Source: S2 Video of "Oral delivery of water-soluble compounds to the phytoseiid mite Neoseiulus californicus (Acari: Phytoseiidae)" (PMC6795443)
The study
The authors compare ways of giving water-based solutions by mouth to predatory mites, using a blue tracer dye to check uptake. The methods are soaking the mites, or offering them soaked spider mites, a solution droplet or solution-saturated filter paper.

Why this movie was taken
It belongs to a test of the droplet method with many mites in one tube. About 100 adult N. californicus females from a commercial population, starved for 24 h in this test, are confined in a closed 0.5-mL polypropylene tube with a single 1-μL droplet of 10% (w/v) Brilliant Blue FCF in water on the inner surface of the cap. The dye is blue; uptake is scored by whether the alimentary canal is coloured. There is no fluorescent marker. Single view of the tube, kept at 25°C. Filmed 1 h after the start of the test and played at 2x speed; about half of the file's frames are repeats. No clock or scale bar is visible in the frames supplied.

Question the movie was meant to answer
When many mites share one tube with one small droplet, where are they, what do they do, and can dye be seen in their bodies at this time?

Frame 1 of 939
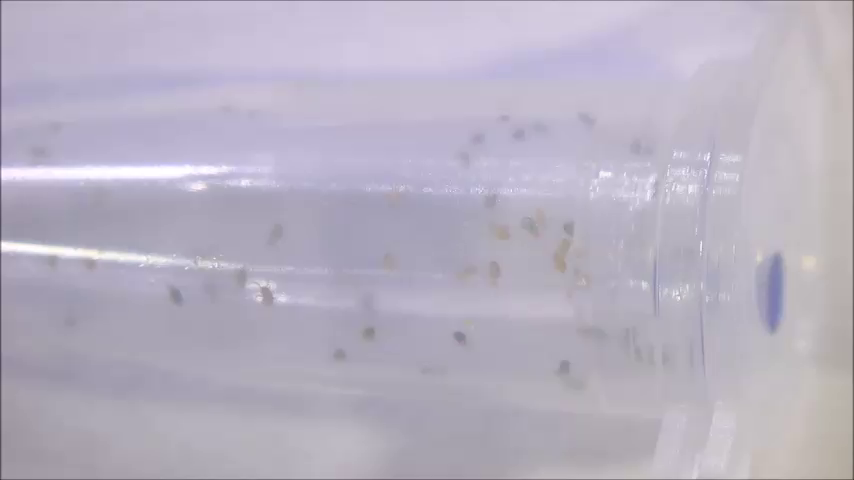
The system is a crowd of starved female predatory mites, each able to drink free water as well as suck fluids from prey. A phytoseiid is blind and explores largely with its sensory front legs. It feeds through piercing mouthparts, and a muscular pharynx pumps liquid into a midgut whose blind pouches (caeca) spread through much of the body. Because the cuticle is translucent, swallowed Brilliant Blue can show through the back. A day without food probably leaves the gut nearly empty and the mites short of water, favouring drinking. The experiment asks whether one small droplet can serve about 100 mites that must each find it.

One hour in, the droplet persists on the cap, so water and dye remain available. Several dozen mites are discernible, scattered along the tube wall with a loose group toward the cap and a few smeared bodies inside the collar. No crowd rings the droplet; the pale spots beside it look like reflections, although blurred plastic could hide a single mite there.

Some mites are dark and others pale and straw-like, consistent with dye-filled guts beside undyed ones. Shadow, defocus and old gut contents could also darken a body, and gut outlines are not resolved, so uptake is likely in some mites but cannot be counted. One frame cannot show who is walking, resting or drinking.

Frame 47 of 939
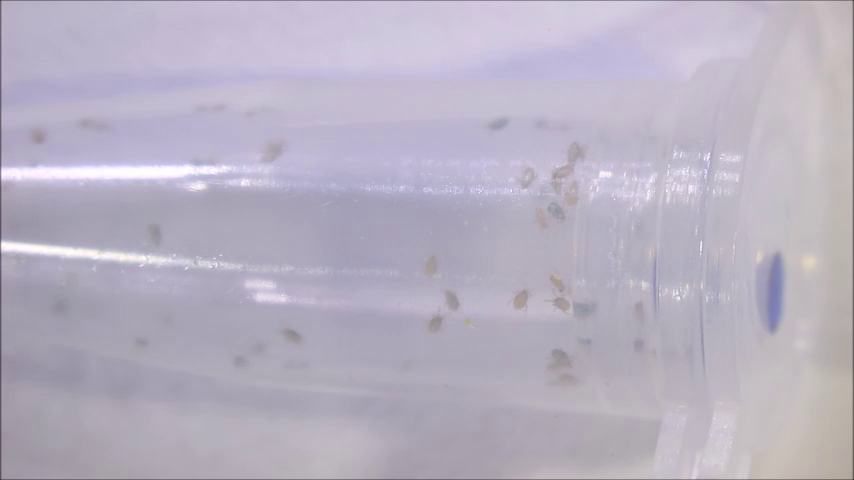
The mites are mostly in active search: nearly every body along the wall has changed place, so 24 h of starvation and an hour in the tube have not immobilised them. Two tan mites differ. One, on the upper wall just short of the step before the collar, keeps the same place and pose. The other, bent and on its side, shifts along the step only while a walker is against it, is left there as the walker moves on, and swings round when the next one pushes past. Being moved by others rather than by its own legs suggests a disabled or dead mite.

The walkers take mixed directions, with no stream toward the droplet, and several collect along the step. Phytoseiids commonly follow edges and leaf veins by touch, so this ridge probably slows them by contact.

Dye uptake is now better supported. Several mites at the ridge and inside the collar are blue-green while neighbours in similar focus are tan, as expected if swallowed dye shows through the cuticle; darkness alone is a poor sign. Late in the interval a faint, mite-sized shape comes up beside the droplet's lower edge. It is too blurred to show drinking, and the droplet's size does not change.

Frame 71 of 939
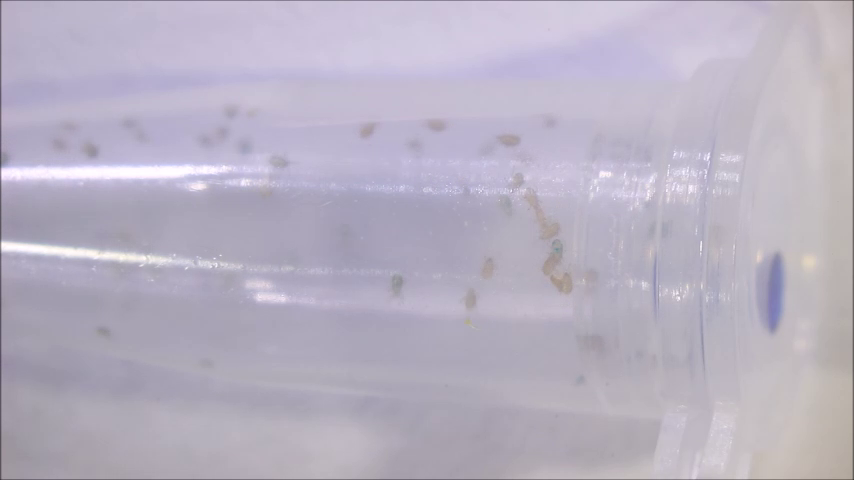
The walkers now pile up on the two mites that do not move. One tan mite settles almost end to end with the still mite on the upper wall, and two more press against the bent mite from either side. A dyed mite creeps along the ridge toward them until the two groups form a broken chain, while others walk past. A stationary body probably stops walkers by touch and invites probing. Starved phytoseiids can turn cannibal, but in this species cannibalism is mainly by adult females on immature stages (PMC13125420), and no feeding is resolved here among adults.

The case for swallowed dye grows stronger. In the creeping mite, blue-green patches lie inside a paler body margin, as expected for filled midgut and caeca rather than dye spread over the cuticle. What appears to be another dyed mite walks steadily from the upper wall across the tube, away from the cap, so dye in the body has not stopped movement. At least three dyed mites are now distinguishable among many tan ones, and others are smeared inside the collar, making uptake uneven.

The faint shape beside the droplet's lower edge goes early in the interval, and no mite is then resolved there. The droplet keeps its size.

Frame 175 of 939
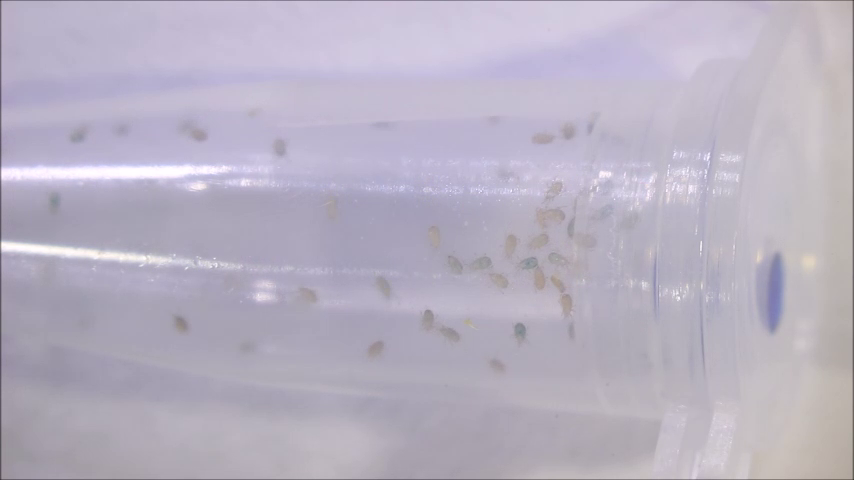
The ridge group proves to be a loose, turning-over gathering. The broken chain comes apart as most members walk off, a new tight cluster of tan and dyed mites packs around the bent mite, and it too opens into about twenty bodies spread back along the wall. The edge probably slows and redirects walkers, so encounters pile up there. The dispersal argues against sustained grappling or cannibalism for most of them. The bent mite and the still tan mite higher up stay throughout; a companion leaves the upper one and another later lies against it, without making it shift.

At the cap, at least one mite-sized shape reaches the droplet. It gathers just below the droplet, streaks pass along the droplet's edge, and a similar shape then sits just above it, as if a mite walked round the rim. Drinking there is possible, but the plastic blurs legs and mouthparts.

At least four or five clearly blue-green mites stand among tan ones in similar focus, the brightest with colour concentrated inside a paler margin. Others move inside the collar. Their greater number probably reflects dyed mites walking into view. Dyed and undyed mites mix freely, so having drunk does not obviously change where they go.

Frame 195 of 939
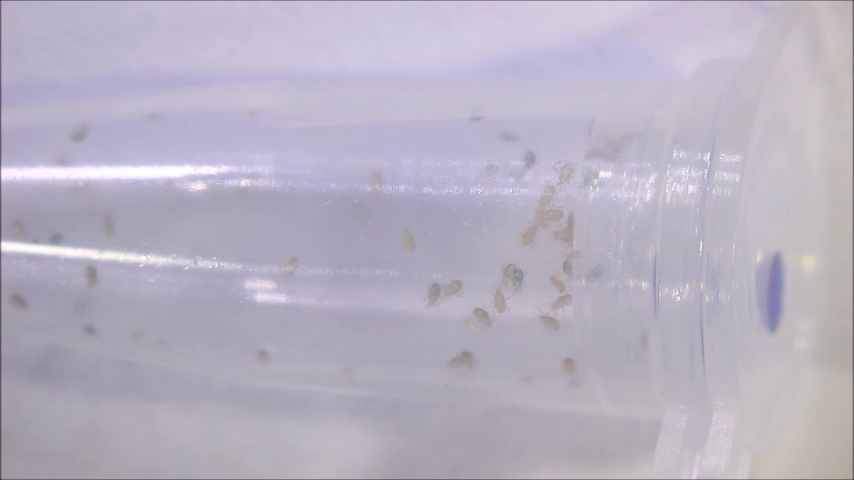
The mites near the ridge split into stayers and walkers. At the upper ridge, other tan mites settle around the tan mite that has not moved so far, one touching it and more forming a short, loose chain. Contact with this motionless body can therefore hold passers-by for a while; mutual rest or one-sided probing could both explain it. The bent tan mite still does not leave, while others walk off in mixed directions.

Dyed mites show the same split. One strongly coloured mite walks down the wall and out of clear view, a fainter one climbs the opposite way, and a third creeps along the ridge group until a tan mite ends up pressed against it. That contact persists, but the mouthparts are unresolved, so attack or feeding cannot be inferred. The third mite's blue-green patches stay within a paler outline as it moves, further supporting dye in the gut. More dyed bodies pass inside the collar, on the droplet's side of the step.

The blurred shape above the droplet goes early, and a small dark one appears at its lower edge near the end. Whether either mite drinks cannot be seen, and the droplet's size does not change.

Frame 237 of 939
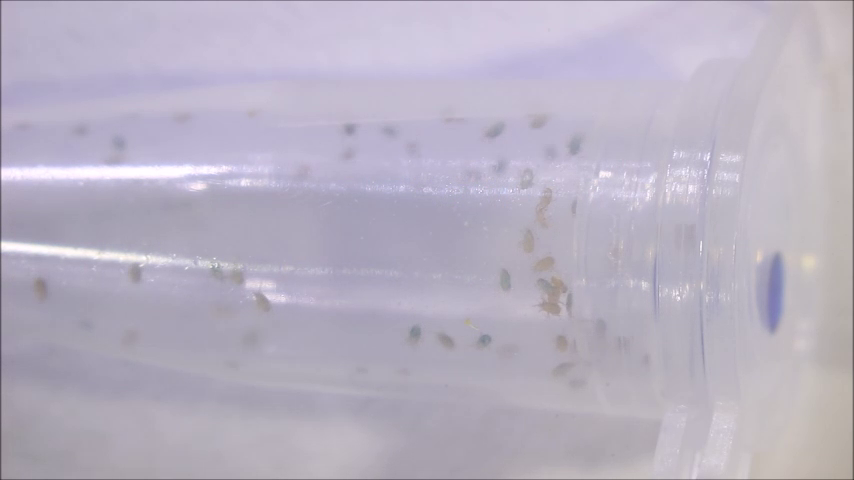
Mites keep leaving and joining the ridge, but contacts centred on two stationary bodies outlast the traffic. On the upper ridge one tan companion stays end to end with the mite that has not moved so far, while the loose chain around them thins. Lower down, the bent tan mite still does not leave, and a greenish mite and several tan ones pack against it. Each cluster is centred on a motionless mite, so that mite may be an obstacle or a target for probing. Feeding on a weak or dead mite is possible, but no mouthparts are resolved.

The dyed mite pressed by a tan neighbour in the last note separates and walks away from the ridge, so that contact was probably a brief encounter rather than an attack. About six blue-green mites are now distinguishable, both on the near wall and blurred farther away, mostly walking and spread among tan ones. Uptake is therefore shared by several mites but remains uneven.

A small blurred shape stays at the droplet's lower edge for the first part of the interval and then goes. It may be a mite at the rim, although drinking is not resolved; afterwards none is visible there.

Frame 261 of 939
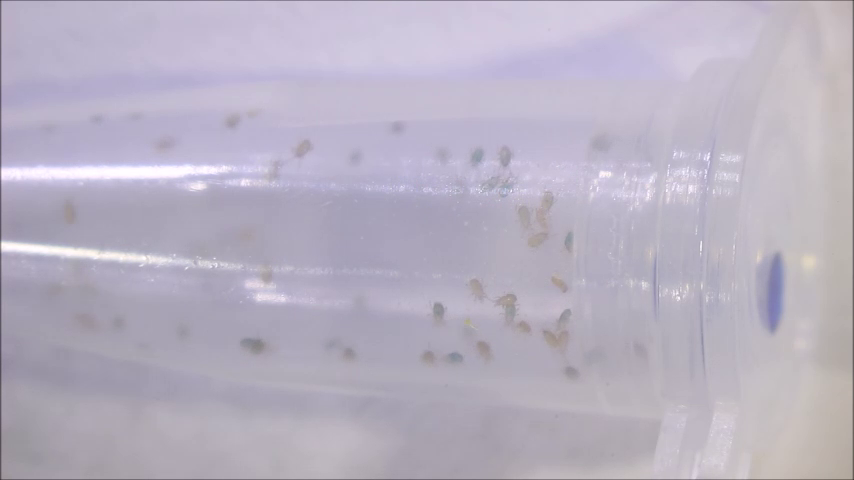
The bent tan mite is left isolated on the ridge as its neighbours disperse, which weakens the earlier suggestion that they were feeding on it. It still does not leave its place, so injury or death remain possible. A tan mite and a greenish mite drift out of that cluster together, overlapping as they move away from the ridge. Such persistent contact suggests clinging, mounting or grappling more than a chance collision, but neither legs nor mouthparts are resolved well enough to choose.

Higher on the ridge, two more tan mites settle beside the mite that has not moved so far and its end-to-end companion, so a motionless body again gathers company while others walk. One dyed mite climbs past them and then slows near other blue-green mites on the upper wall, and another creeps along the lower wall beside a tan one. Dyed mites therefore both walk and linger, with no clear behavioural difference from undyed ones.

The glint on the droplet's upper edge is briefly blotted out, probably by a passing body, and by the end a blurred, mite-sized shape stands just above the droplet. Mites are therefore probably visiting the cap, though drinking cannot be resolved and the droplet keeps its size.

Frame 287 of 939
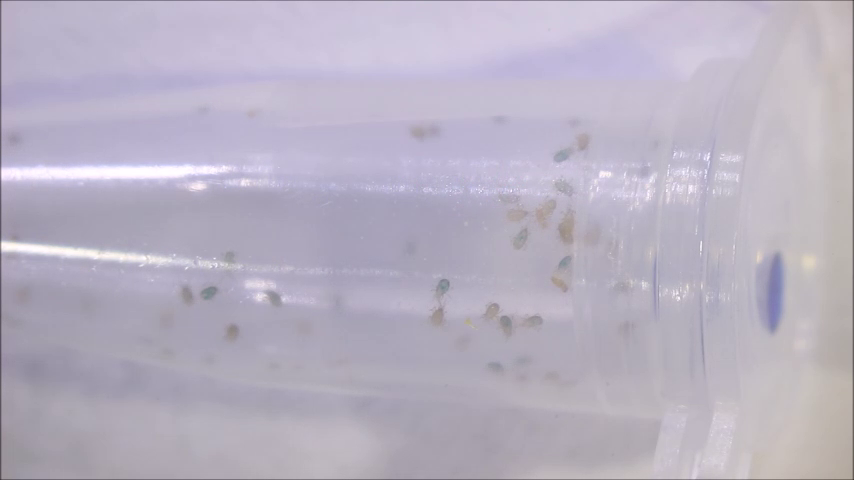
The dyed mites redistribute by walking, and several end up along the upper ridge. The blue-green group on the upper wall breaks up: one mite reaches the ridge and stays there, another follows, and a third, with a vivid blue-green centre inside a paler rim, walks steadily down the tube. It stops on reaching a tan mite, and the two remain end to end. A walker halting on contact probably reflects probing by legs or palps; transfer of fluid between them cannot be inferred.

The tan-greenish pair that left the lower cluster stays pressed together for most of the interval, then loosens slightly. That fits clinging or prolonged probing better than a chance bump, but not successful predation, since neither looks limp or shrunken. The bent tan mite still does not move off, and a dyed mite has settled beside it.

About seven dyed mites are now distinguishable, probably because more have walked into clear view. A blurred, mite-sized shape stays just above the droplet throughout and shifts only slightly. Such lingering beside water would fit a mite resting or drinking at the rim, but its mouthparts and exact contact are hidden by the plastic. The droplet's size does not change.

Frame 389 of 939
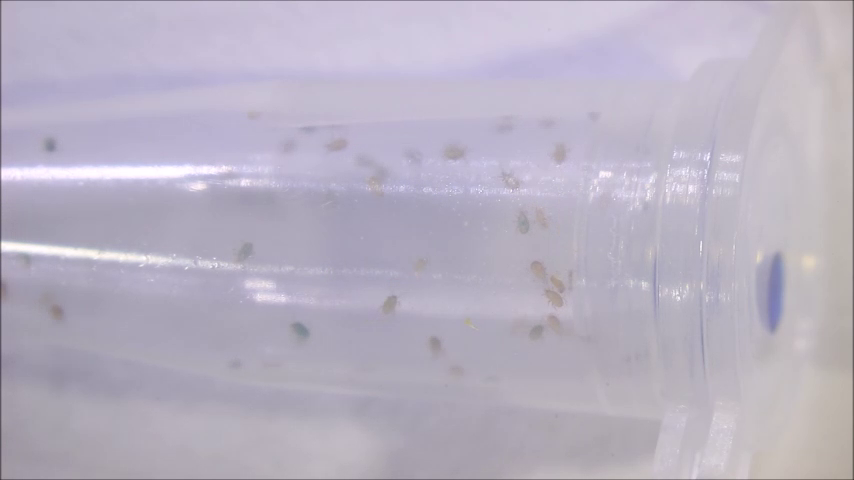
The most telling change is at the cap. A small greenish shape comes to the droplet's lower edge about midway through the interval, and a larger blurred body then settles just below the droplet and is still there at the end, while other shapes come and go above it. Mites thus reach the water's rim and stay, which fits drinking, though mouthparts are not resolved and the droplet's size does not measurably change.

In the tube, tan and dyed mites pack around the bent mite on the ridge, then most walk off. One tan mite remains pressed end to end with the bent mite for much of the second half, so a visitor can stay; probing or feeding are both possible. About five mites also bunch on the open wall away from the ridge and scatter, so the edge is not required for clustering. Near the upper ridge the companion of the stationary tan mite leaves, but that mite keeps its place and pose. Such complete stillness makes death or entrapment likelier than rest.

The dyed mites leave the upper ridge, and only about five are now distinguishable, the most vivid well down the tube wall. The falling count fits changes in which mites are in clear view, not in uptake.

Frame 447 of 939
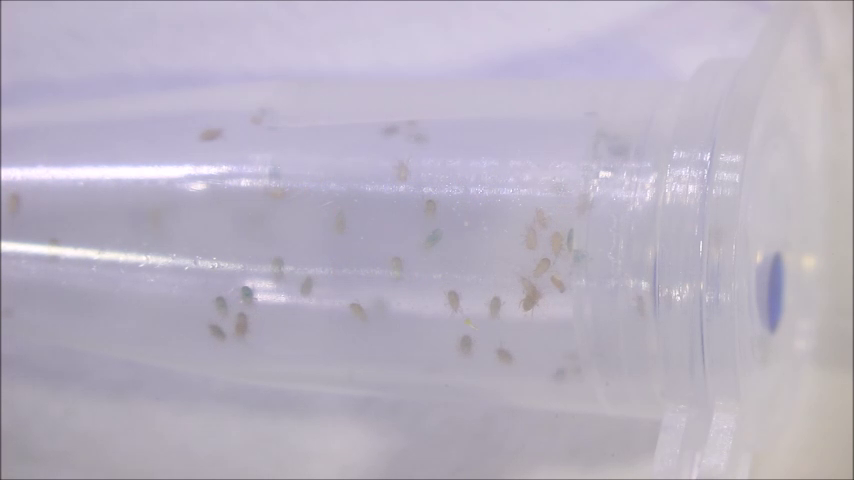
A blurred, mite-sized body stays just below the droplet throughout this interval, with a smaller greenish shape between it and the droplet's edge for part of the time. This is the best sign so far of mites settled at the water, and drinking is likely, but the mouthparts are hidden and the droplet keeps its size.

Meanwhile the mites rebuild a mostly tan gathering along the ridge, supporting the idea that walkers slow and probe one another there. The clearest encounter starts on the open wall: two mites touch, a third joins, and the connected chain shifts to the ridge, where it compacts into a dark, leggy clump. Travelling while in contact suggests clinging, mounting or grappling rather than a passing bump; nothing shows a mite being subdued or fed on. The bent mite and the tan mite higher on the ridge hold their places, and visitors flanking the bent mite leave early.

Farther down the tube, about four mites, including a vividly dyed one, form a looser group. A blue-green mite lingers inside the collar beyond the ridge, with other blurred bodies, so this edge slows mites without barring the way to the cap. About five dyed mites are distinguishable.

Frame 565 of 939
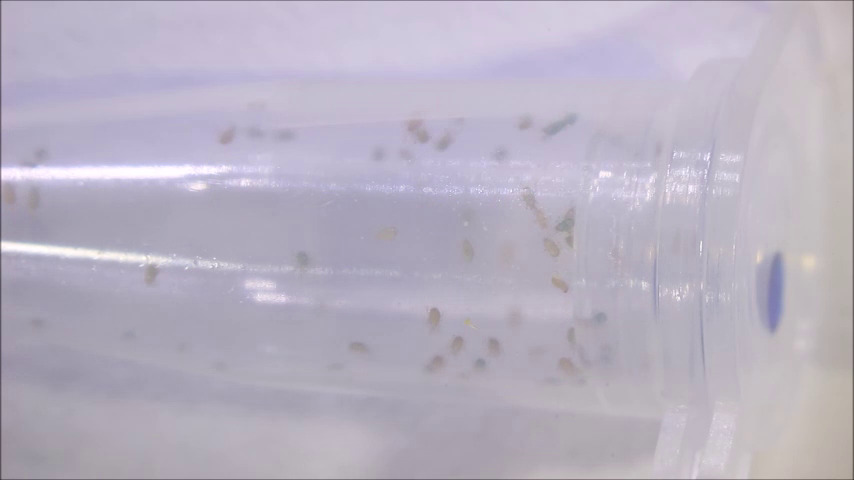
The mite settled below the droplet stays for about the first third of the interval, then its blurred outline breaks up and the place empties. Other mite-sized shapes stand above the droplet for much of what follows. The water is therefore visited in turn by more than one mite, but contact of mouthparts with it cannot be seen.

On the ridge, the gather-and-scatter cycle repeats. Tan mites converge on the bent mite and pack tightly around it, a greenish mite joins, then the cluster opens into more than a dozen separate bodies that mostly walk away. The bent mite is again alone, turned slightly but in the same place, as expected of an inert body jostled by neighbours. The leggy clump from the last note merges into this cluster and cannot be followed. The tan mite higher on the ridge stays in exactly the same pose, first alone and finally with another touching it end to end, so it too is probably dead or stuck.

Several blue-green bodies appear in the collar, smeared by the stepped plastic. Others stand on the ridge, and two appear to touch end to end on the upper wall. About six dyed mites are distinguishable, ranging on both sides of the step.

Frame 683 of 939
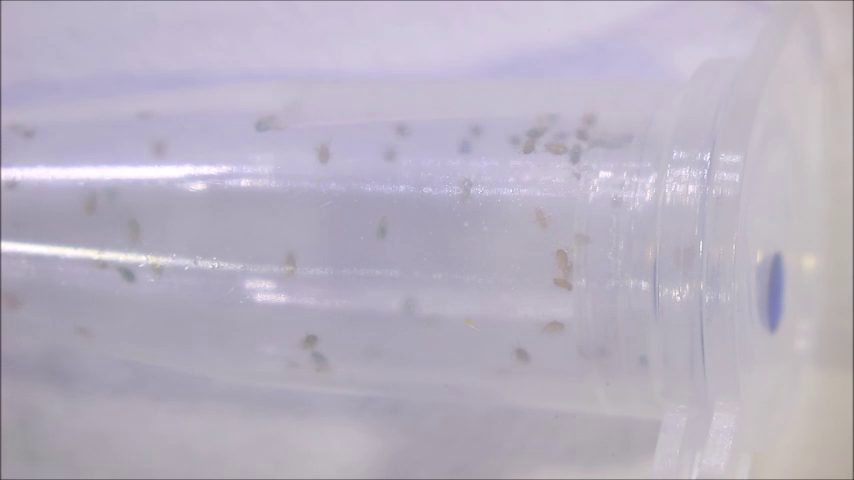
The mites shift their gathering place along the ridge. Walkers leave the lower wall and the loose middle group, and about ten tan and dyed mites end up packed near the top of the ridge, where few stood partway through. Because the hotspot moves, a fixed attractant there is unlikely; chance meetings along an edge, with brief pausing on contact, probably suffice.

The bent mite still does not leave. A tan visitor presses on it early and it swings to a new angle during the contact, then holds that angle once alone, which fits passive displacement rather than walking. Dyed mites draw up beside it, one dark blue-green mite touches it and then departs, and a tan mite finishes pressed against it. The tan mite higher on the ridge also stays put, while a companion packed against it for much of the interval has gone by the end.

Several dyed mites show a vivid turquoise centre inside a duller body, again fitting dye in the midgut. They walk as readily as tan mites, and some are now far down the tube. Blurred shapes come and go above the droplet and, briefly, below it, so short visits to the water are likely. Drinking is not resolved, and the droplet keeps its size.

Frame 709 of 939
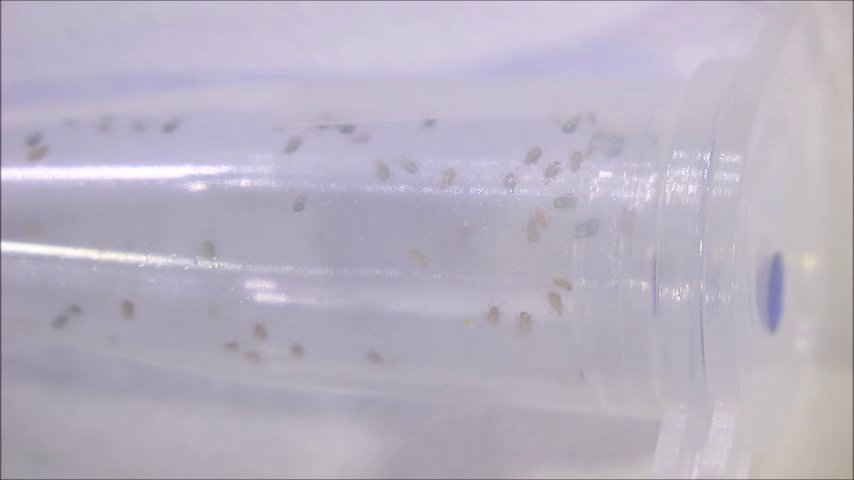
The mites undo one gathering and briefly build another. The pack near the top of the ridge thins as walkers spread along the upper wall, away from the cap. Meanwhile, a dyed mite and several tan ones line up against the middle of the ridge, forming a short column that ends at the bent mite, then loosens. This further supports brief pausing on contact over any fixed attractant.

A dyed mite from that column lingers near the ridge and turns in place from lengthwise to crosswise. Its turquoise core stays within a paler outline as its body rotates, which fits dye held in the midgut better than a reflection or surface stain.

The bent mite still does not leave, and the tan companion pressed against it is gone from that contact by the end. The stationary tan mite higher up also keeps its place and pose while a duller mite settles against it. Another blue-green body lies just inside the collar. At the cap, the glint on the droplet's upper edge is blotted out more than once and a blurred shape appears just above the droplet late on, probably mites passing close to the water; drinking is not resolved.

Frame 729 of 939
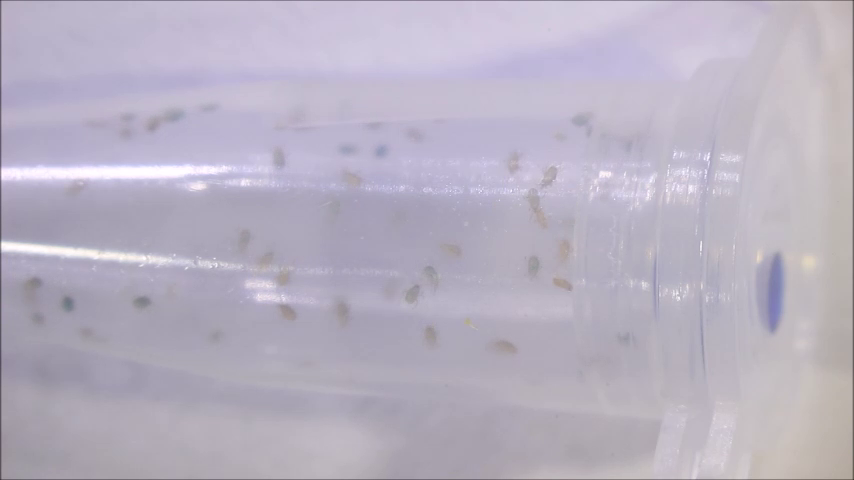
The mites keep walking, and a dyed one gives the clearest case yet of edge-following. The blue-green body just inside the collar moves steadily along the cap side of the step, passes close to the bent mite without settling, and continues toward the lower wall. It follows the step rather than turning toward the droplet, as expected if touch guides its path, although the plastic smears its outline.

The gatherings remain temporary. A tan group lower on the ridge stays bunched for most of the interval, then opens. On the open wall, three tan mites move as a loose oblique row before it breaks up, so mites can also stay close together away from the edge. The bent mite and the stationary tan mite higher up do not leave, and the latter again has a neighbour end to end.

Vivid turquoise bodies now stand far down the tube and blurred along the upper wall, showing that dye-carrying mites range widely. A blurred, tan-looking shape stays just above the droplet throughout, so while one dyed mite passes the water by, another mite is probably on the cap close to it. Its mouthparts are not resolved, and the droplet keeps its size.

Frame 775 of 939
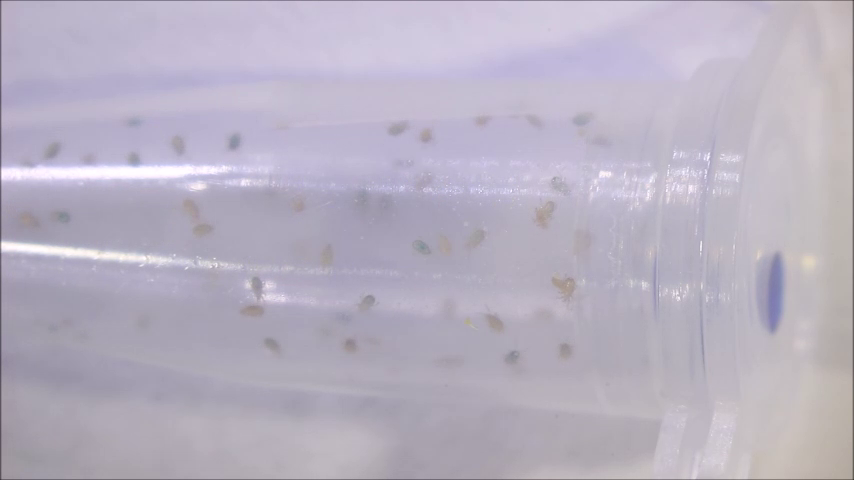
The mites keep roaming, but a few meetings become prolonged standoffs. On the open wall, well away from the ridge, a tan mite and a greyer one meet and hold contact through their outstretched front ends for most of the interval, changing angle only late. Neither climbs onto or drags the other, so mutual probing or threat fits better than predation, though mouthparts are unresolved. Nearer the ridge, a dark greenish mite and a tan one face each other in the same way for about the first third and then part, so the duration of contact varies between pairs.

A tan companion climbs against the bent mite early and overlaps it for the rest of the interval, forming a leggy clump. Such a long stay on an inert body makes feeding a real possibility, with clinging and probing as alternatives. The stationary tan mite higher up gains two neighbours, then ends in a compact clump.

Turquoise-centred mites cross the upper wall and the middle of the tube among tan ones, so uptake still looks uneven. Blurred shapes stand above the droplet for most of the interval, so mites are probably at or near the water, but drinking is not resolved and the droplet keeps its size.

